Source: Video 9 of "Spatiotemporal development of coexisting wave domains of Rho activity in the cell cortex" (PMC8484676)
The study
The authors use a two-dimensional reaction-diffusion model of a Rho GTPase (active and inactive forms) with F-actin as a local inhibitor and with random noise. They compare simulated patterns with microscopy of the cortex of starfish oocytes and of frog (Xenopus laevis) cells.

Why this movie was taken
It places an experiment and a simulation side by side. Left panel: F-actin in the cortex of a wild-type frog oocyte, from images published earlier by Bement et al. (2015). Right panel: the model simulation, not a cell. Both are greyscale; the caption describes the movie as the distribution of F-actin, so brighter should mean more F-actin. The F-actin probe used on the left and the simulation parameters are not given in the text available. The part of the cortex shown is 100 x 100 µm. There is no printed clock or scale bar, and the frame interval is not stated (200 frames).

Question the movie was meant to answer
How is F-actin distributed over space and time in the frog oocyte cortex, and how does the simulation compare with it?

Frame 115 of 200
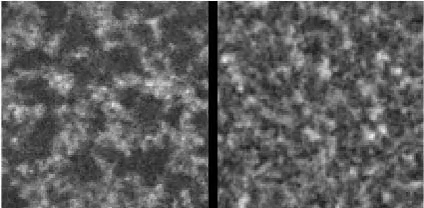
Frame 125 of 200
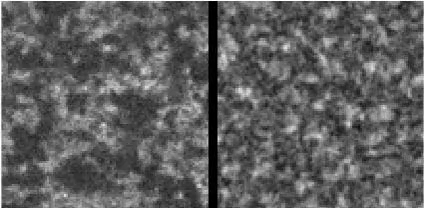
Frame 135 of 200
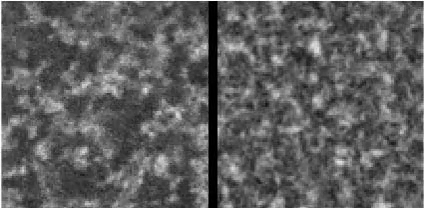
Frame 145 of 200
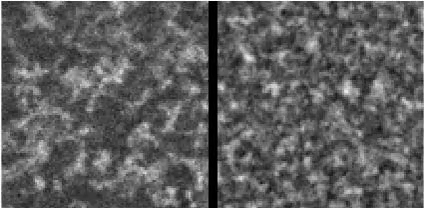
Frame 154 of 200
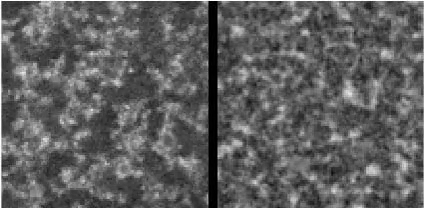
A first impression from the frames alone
A lasting F-actin band moves along its own length by being replaced, not carried. Seen: the band keeps its outline for about 35 frames. Its right end disassembles into a detached remnant while its left end extends, so its centre moves about 24 µm between frames 116 and 140. The whole pattern slides less than 2 µm in that direction during frames 116-125. The ground it covered near frame 118 has lost most of its excess F-actin by frame 135. It then stops, shifting only about 2 µm in frames 135-145, and breaks up. Established: Rho/F-actin excitability can give waves that move perpendicular to their front. Inference: here activity travels along a strip, as if recovered cortex is available only at one end or the clearing below cannot be invaded. The travel is in the same sense as the slow slide, so advection or a gradient in GEF, GAP or recovery state could bias the direction. A chain of separate firings would look the same.

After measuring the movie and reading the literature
Moving actin band is patches lighting in turn
One bright strip of actin at the surface of a frog oocyte seems to slide sideways, but its material stays put while neighbouring patches brighten and fade one after another, in an order that chance alone could give.

This rests on 1 band in 1 oocyte. The tests that would show a cause, Rho imaging at the growing end and sparse actin speckles, cannot be run on these data.

The frog oocyte surface flickers with patches of F-actin. The first reader saw one strip of patches travel along its length by replacement, not transport. I first removed the slow slide of the field, about 0.3 px down and 0.26 px left per frame; the simulation panel does not move. Over frames 116-140 the slide is 3.1 µm left and 3.5 µm down. The band's bright weight moves 16-18 µm left, less than the 24 µm claimed. In cortex coordinates it moves about 16 µm left and 5 µm up, so part of the shift is across the strip.

That the strip is not carried along its length is well supported. The registered kymograph is a staircase of nearly vertical patches. Band texture moves at most 0.03 px/frame along the strip at fine and middle scales (0.13 at the coarsest), against 1.4 for the centroid, and the method recovers an imposed motion. The right half of the old footprint loses over 90% of its excess F-actin by frame 135. The movement then stalls.

Whether activity is passed along is undecided. Peak time against position has rank correlation -0.95, more ordered than any of 768 grid strips in the movie. But the strip was picked by eye. Direction-free random movies reach 0.95 in 2 of 6 whole-movie sets, and in 1 of 5 sets with space and time decoupled. Ordered strips overall show no clear excess over these, whereas starfish waves do (7.1% against 0.4%) and blastomeres do not. Against chance, no surrogate strip as bright as the band reaches 0.95 (0 of 79, 0 of 38), and the left-going tilted-line score just exceeds its surrogates.

Bias by the slide is not supported: the band shifts up while the slide goes down. Limited recovery, a clearing that resists invasion, or gradients in regulators are untested.

The paper says such activity has little or no lateral movement, which fits fixed patches firing at staggered times. Short erratic travel is known in engineered frog oocytes (PMC9206115). Supplementary Figs S9 and S10 could not be displayed, and the 2015 paper could not be opened.

Verdict: real, smaller than claimed, and most simply ordinary flicker that happened to fire in order; a brief relay remains possible.

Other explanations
1. Short relay, each patch triggering the next, about 18%. For: very monotonic order; no brightness-matched surrogate equals it; parts of the kymograph at y 75-90 slope continuously; left-going tilted-line score 1.90 against 1.56 ± 0.12, surrogate maximum 1.85. Against: one event chosen afterwards; all-direction score 1.90 against a surrogate maximum of 2.06; no clear excess of ordered strips across the movie, while starfish waves show one.
2. Slow oblique front crossing the strip: could add to either account. The band moves about 5 µm up and coarse texture creeps up. Not excluded.
3. F-actin carried along the strip, under 2%: texture is still along the strip.
4. Whole-field slide as the whole cause, under 3%: it gives 3 of 16-18 µm left, and points down while the band goes up relative to cortex.
5. Direction set by advection or a gradient: untested as a cause. The sense agrees with the slide horizontally, not vertically. Ordered strips also ran mostly left (7 of 7) and up (6 of 8), but they overlap, and some lie where horizontal drift is near zero.
6. Encoding or time gaps: single frames only.

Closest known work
Nearest: PMC9206115 (opened). Engineered immature frog oocytes show Rho flickers without propagation, or 'pulse-mediated turbulence', maxima that move erratically a short distance and vanish. Same: patchy activity with short travel in frog oocytes. Differs: Ect2 with or without RGA-3/4 is expressed, and Rho is read. Left as new here: one drift-corrected F-actin example with ordered patches, in a cell described as wild type.
PMC8484676 (opened): same movie; flickering patches, no event followed, no drift correction in what I read.
PMC4905281 (opened): review; Rho waves followed by F-actin waves are normal in frog oocytes. Not about travel along a band.
PMC2851664 (opened): Dictyostelium actin waves keep shape while moving by assembly in front and loss behind. Same replacement principle, other cell and geometry.
PMC10332813 (opened in passages): review of actin wave mechanisms, with lateral protrusion waves and advection models.
Bement et al. 2015 (PMC4849138), source of the images, was not in the open collection: unchecked.

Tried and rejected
Largest connected component as the band: it merges with the network and its extent jumps. Onset estimate in a check: wrong because of an undefined threshold; redone in a check. Tilted-line score: mixed, and the simulation also beat its own surrogates (1.73 against a maximum of 1.59), so it is not decisive. Surrogates in a check kept space-time coupling and ignored brightness; a check added a decoupled version and brightness matching, which weakened the statement that chance explains the order. Mean signed direction bias over the movie is small (-0.05, -0.07). Not run because no data exist: Rho lead at the growing end, bleaching or sparse speckles, other oocytes.

